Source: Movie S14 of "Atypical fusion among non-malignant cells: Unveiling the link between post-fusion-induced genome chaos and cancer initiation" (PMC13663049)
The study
The authors co-culture two populations of non-transformed human breast epithelial cells (M13SV1), one with H2B-GFP and one with H2B-mCherry, select clones carrying both labels after spontaneous cell fusion (hybrids), and follow them at early (4-6) and late (20-22) passages.

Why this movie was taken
It belongs to the single-cell fate tracking of hybrids. Cells were synchronised by double thymidine block, reseeded and filmed from about 6-8 h after release on an Incucyte SX5, 20x objective. Single panel: phase image overlaid with green and orange fluorescence. H2B-GFP and H2B-mCherry both mark chromatin; yellow to orange presumably means both are present. Images were taken every 15 min for up to 72 h; if each frame is one time point, 275 frames span about 68 h (inferred). No clock or scale bar is visible in the two frames checked. Clone and passage are not stated. The file was matched by its number and caption order.

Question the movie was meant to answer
What happens to a hybrid cell and its nuclei, and to any progeny, over long-term imaging?

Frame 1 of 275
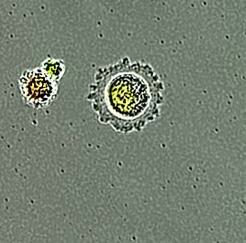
The hybrid here belongs to a breast epithelial clone founded by spontaneous fusion several passages earlier, so it carries chromatin from two parents, one supplying H2B-GFP and the other H2B-mCherry. Both histones are built into nucleosomes, so the labels follow the DNA itself. A freshly fused cell can keep its parental nuclei separate, or the two genomes can merge in one nucleus, often when they share a mitotic spindle. Its doubled chromosomes and extra centrosomes then make later divisions error-prone. The film asks whether this cell divides, arrests or dies, and how its nuclei are passed on after release from the thymidine block.

At present the central cell is attached but not fully spread. A thin, ruffled lamella extends on all sides of a domed, phase-bright cell body, an even fringe with no chosen direction. One moment cannot tell whether it is still spreading after reseeding or starting to round for mitosis, which cells 6-8 h after release could be nearing. Both histone labels overlap in a region occupying one side of the body, consistent with a hybrid nucleus set off-centre, although I cannot tell whether it is one nucleus or two pressed together. The two small neighbours, also labelled, are compact and rough-edged: poorly attached living cells, or dying cells or fragments.

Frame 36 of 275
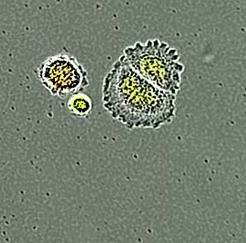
The hybrid has gone through mitosis and split into two daughters, so it is not arrested. It withdrew its lamella about 1 h into the film and rounded into a phase-bright sphere, as cells do when they loosen adhesions and stiffen their actomyosin cortex to make room for the spindle. It stayed round for about 3 h (inferred timing). Division in many epithelial cells takes about an hour, so the spindle checkpoint may have been delayed by extra chromosomes or centrosomes, though no spindle is visible.

The daughters emerged unequal: one respread while the other was still a small, compact ball lying on it, and the small one then flattened alongside. The furrow itself fell between two time points. Both are now flat and meet at a sharp border, and both keep both histone labels in similar balance, consistent with inheritance of chromatin from both parents. The larger daughter's chromatin looks elongated or two-lobed, possibly two nuclei from uneven segregation.

The neighbours look alive: the larger now has a thin margin, while the smaller has just rounded, either entering mitosis or detaching.

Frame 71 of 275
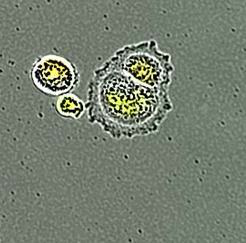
The two daughters are in interphase, living as a two-cell epithelial island: neither rounds or divides over roughly 9 h (inferred). They protrude only from their free edges and share a continuous outer lamella, while the contact between them stays quiet, probably held by cadherin junctions. Their border fades midway but returns sharply, so there is no sign that they re-fused. Later, both cell bodies thicken into granular domes inside the thin lamella, probably as organelles and vesicles gather around the nuclei and cortical tension rises. The larger daughter's chromatin remains broad and lobed, which fits one misshapen nucleus or two touching ones; granules blur its outline.

The larger neighbour has just lost its ruffled margin and become a smooth, bright sphere with signal concentrated centrally, consistent with mitotic entry, though detachment could look similar.

The smaller neighbour stayed round for about 6 h without dividing, then became irregular, making the earlier suggestion of mitotic entry less likely; it may be poorly attached or stressed.

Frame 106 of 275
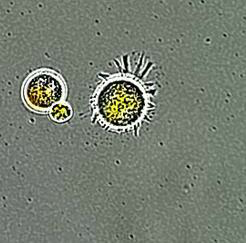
The larger daughter has entered mitosis and taken in its flat sister, most likely by cell fusion. Through the preceding hours the pair stayed flat with a persistent border, and their chromatin drifted apart in label balance, the smaller daughter becoming clearly richer in H2B-mCherry. That divergence argues for separate cytoplasms, because shared histone pools should even it out. The larger cell then rounded alone within 15 min (inferred) while its sister was still spread. In the next 15 min the sister's body was drawn into the sphere as a tapering tail, and after another 15 min one sphere remained. Its labelled chromatin now forms one mass of intermediate label balance, which favours mixing over stacking or engulfment, though neither is excluded at this point. Retraction fibres, membrane tethers to old adhesion sites, fan out across the sister's former territory too. No metaphase plate is visible.

The larger neighbour has stayed round for about 9 h without dividing, so it is either arrested in mitosis or, probably, poorly attached. The smaller one extended a brief protrusion, then rounded. They have drifted apart and touched again, supporting weak adhesion.

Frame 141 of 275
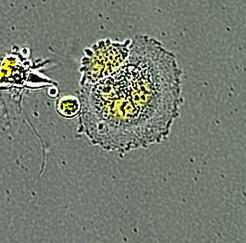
The merged hybrid has divided very unequally, giving a large cell with several nuclei and one small labelled partner. It stayed round for about 3.5 h after the merger (inferred), then its outline dented, and within 15 min it pinched into a large and a small lobe as its chromatin split into separate masses. This is visible cleavage, so death or simple detachment is ruled out. Neither product recovers the mCherry-rich balance of the absorbed sister: both masses carry the same mixed ratio at the split. That supports true fusion and a shared mitosis, and makes it unlikely that the small cell is the earlier sister re-emerging. The larger cell flattens quickly with three chromatin masses, which suggests missegregation, perhaps on a multipolar spindle, with cleavage completed around only one product.

The small cell stays rounded, rides the larger one's margin, crosses over its centre and finally flattens beside it on the other side behind a blebbing, ruffled edge.

The larger neighbour blebs violently after about 12 h round, then apparently attaches and extends a tapered process. Late mitotic exit or stress could explain this, but completed apoptosis fits poorly. The smallest neighbour stays round.

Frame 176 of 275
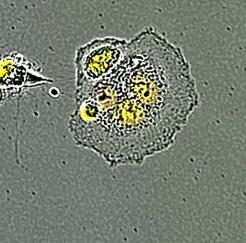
The hybrid is now a stable multinucleate interphase cell. Over about 9 h (inferred) it stays flat, widens its lamella and keeps three distinct chromatin masses, each with dark, nucleolus-like spots. This strengthens the earlier reading of three nuclei over one lobed nucleus, probably left by a faulty mitosis without complete cytokinesis. Their label balance drifts from H2B-GFP toward H2B-mCherry, unequally between nuclei, while the small partner shows less drift. Unequal histone expression, import or turnover could explain this. Slow mCherry maturation fits poorly, since fluorescent proteins typically mature within minutes to tens of minutes (PMC5802385), and the drift does not establish chromosome loss.

The small partner stops blebbing midway and gains a smooth, thin lamella around a compact oval body, suggesting its cortex has re-coupled to the membrane. Some of that lamella may belong to the hybrid.

The smallest neighbour, long round at the hybrid's edge, moves over or into it late and ends beside the nuclei, smaller and with crescent-shaped signal. This suggests engulfment of a dying cell, though it may only lie on top. The tapered neighbour changes little.

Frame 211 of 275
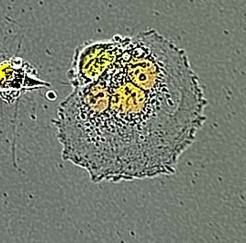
The small partner takes up the smallest neighbour, or at least its labelled contents, over about 2 h (inferred). The neighbour loses its round, phase-bright outline between the partner and the hybrid's most mCherry-rich nucleus; its GFP-rich signal spreads, shifts away from that nucleus and becomes continuous with the partner's chromatin. The partner's signal then rises by about half, close to the amount the neighbour carried, and becomes richer in GFP. Detachment would not give this gain, so fusion or engulfment is more likely, although a flattened cell lying under the partner could look similar. The signal persists for hours, which argues against rapid digestion. The partner then loses its smooth lamella, and its edge becomes ruffled and notched.

The hybrid remains in interphase with three nuclei, now more than 20 h since it respread. They neither condense nor fuse; they look larger and press together with flattened contacts, probably drawn in by microtubules and dynein around shared centrosomes. Enlargement could reflect growth with DNA replication or simple flattening. Its vesicles crowd around the cluster and its lamella broadens mostly away from the partner. Its different label balance favours separate cytoplasm. The tapered neighbour changes little.

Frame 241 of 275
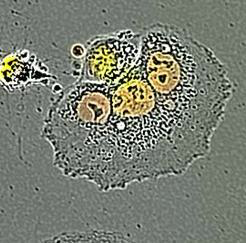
The hybrid remains in interphase, still trinucleate about 7.5 h later (inferred). Its nuclei swell and round up, loosening into an arc around the partner. In the most mCherry-rich nucleus, the dark, nucleolus-like spots give way to one large branched body, suggesting nucleolar fusion and active ribosome production. Vesicles spread outward from the nuclei and a bright vacuole appears. This flat, granular form resembles senescence, but M13SV1 cells are SV40-immortalised, which typically weakens p53/Rb arrest; slow S or G2 is equally possible.

The partner's border sharpens into clefts on two sides, yet stays unclear where its tip meets the middle nucleus. A faint GFP-rich tract persists there. The partner had a clear border and no such tract before it took up the smallest neighbour, whose signal was similarly GFP-rich, so the tract is more probably leftover neighbour chromatin than a chromatin bridge from the division; a nuclear lobe or out-of-focus signal is also possible. A narrow neck to the hybrid may remain, although the differing label balances argue against free mixing.

The tapered neighbour changes little.

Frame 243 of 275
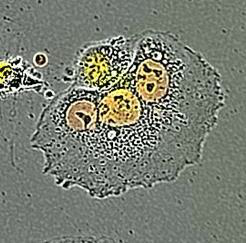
The hybrid remains a trinucleate interphase cell over this half hour (inferred): none of its nuclei condenses and the cell does not round. The branched nucleolus-like body persists, so it was not a passing focus effect. After allowing for a shift of the whole field, the nuclei move slightly away from the partner. The vesicles beside them thin out and partly line up in radial rows, which would fit transport along microtubules, although two time points cannot show direction. The lamella sharpens into points and notches on one side, suggesting local retraction between adhesions.

The partner's border can now be traced almost continuously past its tip, with part of the faint GFP-rich tract apparently on the hybrid's side. This weakens the open-neck idea; material from the absorbed neighbour, a micronucleus or a nuclear lobe fits, and a strand crossing the border is not excluded.

The small round body beside the partner abruptly moves toward the tapered neighbour, so it is probably a loose dead cell or fragment.

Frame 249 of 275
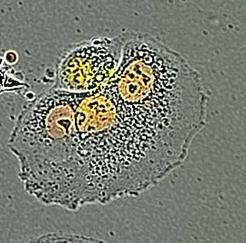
The hybrid stays in interphase with three nuclei for another 1.5 h or so (inferred), while its cytoplasm reorganises. Vesicles thin out beneath the mCherry-rich nucleus and pack beside and below the far nucleus. This shift is mostly complete within the first 45 min, and only sparse vesicles are left in the lamella near the mCherry-rich nucleus. Motor transport or cortical flow could each do this. The bright vacuole fades in the same period, by fusing, emptying or leaving focus. The lamella keeps edging outward on the vacated side, while the opposite margin ends drawn into a smooth, thick rim, suggesting local retraction.

The far nucleus separates from the middle one, whereas the other two stay pressed together, so the trio is not tightly bound. The middle nucleus gains a C-shaped, nucleolus-like body, consistent with nucleolar remodelling.

The partner rounds inside a longer, brighter border. Its GFP-rich tract narrows at the tip and now seems mainly on its own side, favouring material held inside it, such as absorbed neighbour chromatin, a nuclear lobe or a micronucleus, although a thin bridge remains possible.

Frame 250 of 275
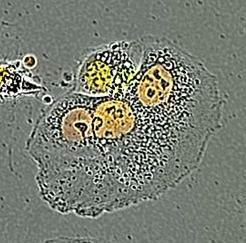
The hybrid stays a flat, trinucleate interphase cell over these 15 min (inferred). Once a shift of the whole field is allowed for, its nuclei hold their positions relative to each other and to the neighbours, so they are not being actively moved now. The nucleolus-like bodies persist, the C-shaped one included, and no chromatin condenses.

The main change is in the cytoplasm: vesicle clearing now reaches beneath the middle nucleus, leaving scattered, ring-like vesicles where they were packed, while the mass under the far nucleus stays dense. This continues the earlier redistribution, by motor transport or cortical flow. The thick, smooth rim has thinned without clear inward movement, suggesting that its retraction was a brief contraction or fold that relaxed.

The partner's lower border now stops short of its tip, where vesicles and the faint GFP-rich tract lie next to the middle nucleus. A narrow bridge is therefore harder to dismiss than in the last note, though overlap or focus could hide the membrane.

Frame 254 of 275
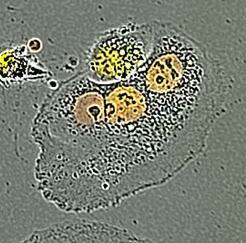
The small partner pulls its body together and separates more clearly from the hybrid over this hour (inferred). Its tip shortens stepwise, and the smooth, bright lower border lengthens until it curves nearly around that side, with a strip of hybrid cytoplasm between it and the middle nucleus. Cortical contraction, or peeling of its edge off the hybrid, could do this. The faint GFP-rich tract withdraws with the tip into the partner's granular half and no longer reaches the hybrid's nuclei. A persistent chromatin bridge is therefore less likely than the last note suggested; GFP-rich material from the absorbed neighbour, lying inside the partner beside its own nucleus, fits better, and a nuclear lobe or out-of-focus signal is possible. Granules blur the partner's chromatin, so its rounding is not evidence of mitosis.

The hybrid stays in interphase: its three nuclei keep their nucleolus-like bodies and their arrangement. The outer edge of its vesicle mass draws in toward the nuclei, while the lower lamella advances modestly, consistent with continued inward transport or flow alongside actin-driven spreading.

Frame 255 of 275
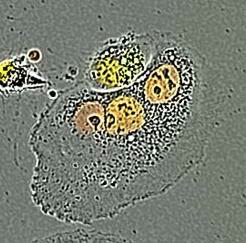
The partner now has an almost complete border against the hybrid, which further weakens the case for a shared cytoplasm or chromatin bridge. In these 15 min (inferred), once the field shift is allowed for, its lower rim extends as one smooth, bright curve past the former tip into the cleft beside the far nucleus. The partner also edges slightly away, and the strip of vesicle-filled hybrid cytoplasm between it and the middle nucleus widens a little. Its own contraction or the hybrid's movement could do this.

The hybrid stays a trinucleate interphase cell, with its nucleolus-like bodies intact. Its two halves behave oppositely: vesicles and the far nucleus shift inward from the far flank, while the lamella advances a little on the opposite side and toward a cell below, nearly closing that gap. This suggests weak polarisation, probably rear contraction coupled to actin-driven protrusion, but one interval cannot establish migration.

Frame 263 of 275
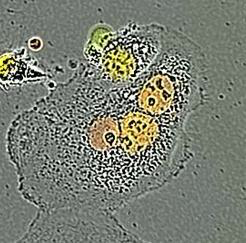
The hybrid is now polarised, which strengthens the migration reading. Over these 2 h (inferred), its far flank pulls in, first leaving retraction fibres and a thick straight rim, then a concave notch, while the opposite lamella advances, probably through rear actomyosin contraction coupled to actin-driven protrusion. Vesicles that had cleared from that lamella spread back across it. The three interphase nuclei move the other way and regroup, the far one meeting the middle one again. Rearward actin flow could carry them.

The hybrid also bridges the gap to the cell below, first by thin threads, then by a broad connection without a visible border. This may be overlap or junction formation; fusion would require evidence of cytoplasmic mixing.

The partner pushes out a smooth, GFP-rich dome within about 45 min as its bright border fades, soon after its separate GFP-rich tract ceases to be distinct. The dome is probably a large bleb holding GFP-rich histone, either left from the absorbed neighbour or leaked from the partner's own nucleus; nuclear herniation or early death is possible. Its main chromatin remains intact.

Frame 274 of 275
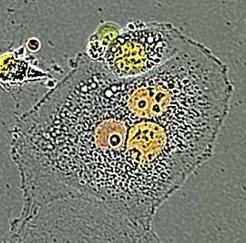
The hybrid reverses its polarity over these 2.75 h (inferred), so the previous migration reading is weakened. New lamella fills the notched far flank within about an hour and keeps advancing, while the opposite margin later draws in and leaves folds. Actin protrusion and contraction have probably swapped sides. The three nuclei remain in interphase and end more central. Larger phase-bright vesicles collect along the retracting side of the granular zone, possibly swollen endosomes or lipid droplets, a possible sign of stress.

The contact with the cell below widens, but a faint arched border reappears across it, favouring overlap or a junction over fusion.

The partner compacts behind a bright border, separating further from the hybrid, and accumulates vacuoles. Its GFP-rich dome persists and turns granular beside a second, vesicle-filled bulge. Ordinary blebs retract within minutes, so this suggests lasting cortical or nuclear damage; its chromatin has not visibly condensed or fragmented, so death is not established.

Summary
The hybrid combines chromatin from two parents, so H2B-GFP and H2B-mCherry report how the fused genome is packaged at each division. Times are inferred from 15 min per frame. It rounded at about 1 h, stayed round for about 3 h and by 8.75 h had become two unequal, flat daughters. During a quiet interphase the smaller daughter became richer in H2B-mCherry. At about 25 h the larger daughter rounded for a second mitosis and within 30 min drew in its still-flat sister, most likely by fusion. The merged sphere stayed round for about 3.5 h, then furrowed at about 29 h into a large cell and a small labelled partner. The large cell respread with three chromatin masses, clear by about 35 h. Faulty segregation with incomplete cytokinesis is the likely cause, although no spindle was seen. For the remaining 39 h or so the hybrid stayed in interphase: its three nuclei never visibly condensed or merged, while the lamella spread, shifted polarity and met another cell. At about 45-47 h the partner took up the GFP-rich content of the smallest neighbour. From about 63 h it compacted, then formed a persistent GFP-rich dome by 65.5 h.

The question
The movie answers the question largely. This hybrid survives for about 68 h, divides twice, re-fuses with its own daughter between those divisions and ends as a large trinucleate cell that does not round again (frames 101-104, 116-118, 141, 274). The sister's distinct label balance disappears into an intermediate one, and neither division product recovers it, which favours fusion over stacking or engulfment. The same footage is also deposited as Supplementary Movie S5, captioned as a mitotic hybrid fusing with an interphase hybrid to give a multinucleated daughter. All three nuclei keep signal, with differing label balances, so both genomes probably persist, but overlaid intensities do not measure chromosome content. The small partner is progeny of the second division, with a separate-looking border by frames 254-274, and ends damaged but not demonstrably dead. The movie cannot show whether the final interphase is permanent arrest or slow cycling.

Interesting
First, three nuclei in apparently one cytoplasm carry different label ratios (frames 241-274), although the chromatin masses had similar ratios when the cell divided. This could reflect unequal histone supply, nuclear import, transgene copies or asynchronous replication. I am confident of the difference, not of its cause. Photobleaching one nucleus and measuring recovery, with FISH and EdU labelling, would separate these.

Second, the most mCherry-rich nucleus turns several nucleolus-like spots into one branched body (frame 241), then a compact ring (frames 254, 274). My earlier suggestion of active ribosome production now looks weaker, because rounded nucleoli often accompany reduced RNA polymerase I activity. Confidence is moderate; fibrillarin and nucleophosmin staining with 5-ethynyl uridine pulses would test it.

Third, the partner gains signal equal to about half its own as the smallest neighbour disappears into it (frames 181-190), and later carries a GFP-rich tract and a dome that lasts almost 3 h with little mCherry. Fusion or engulfment could supply this material; histone released by nuclear rupture, or early death, could also make the dome. Confidence is moderate for the uptake and low for its link to the dome. A membrane label would separate fusion from engulfment, and live NLS and cGAS reporters, a DNA dye and a caspase sensor would test the dome.

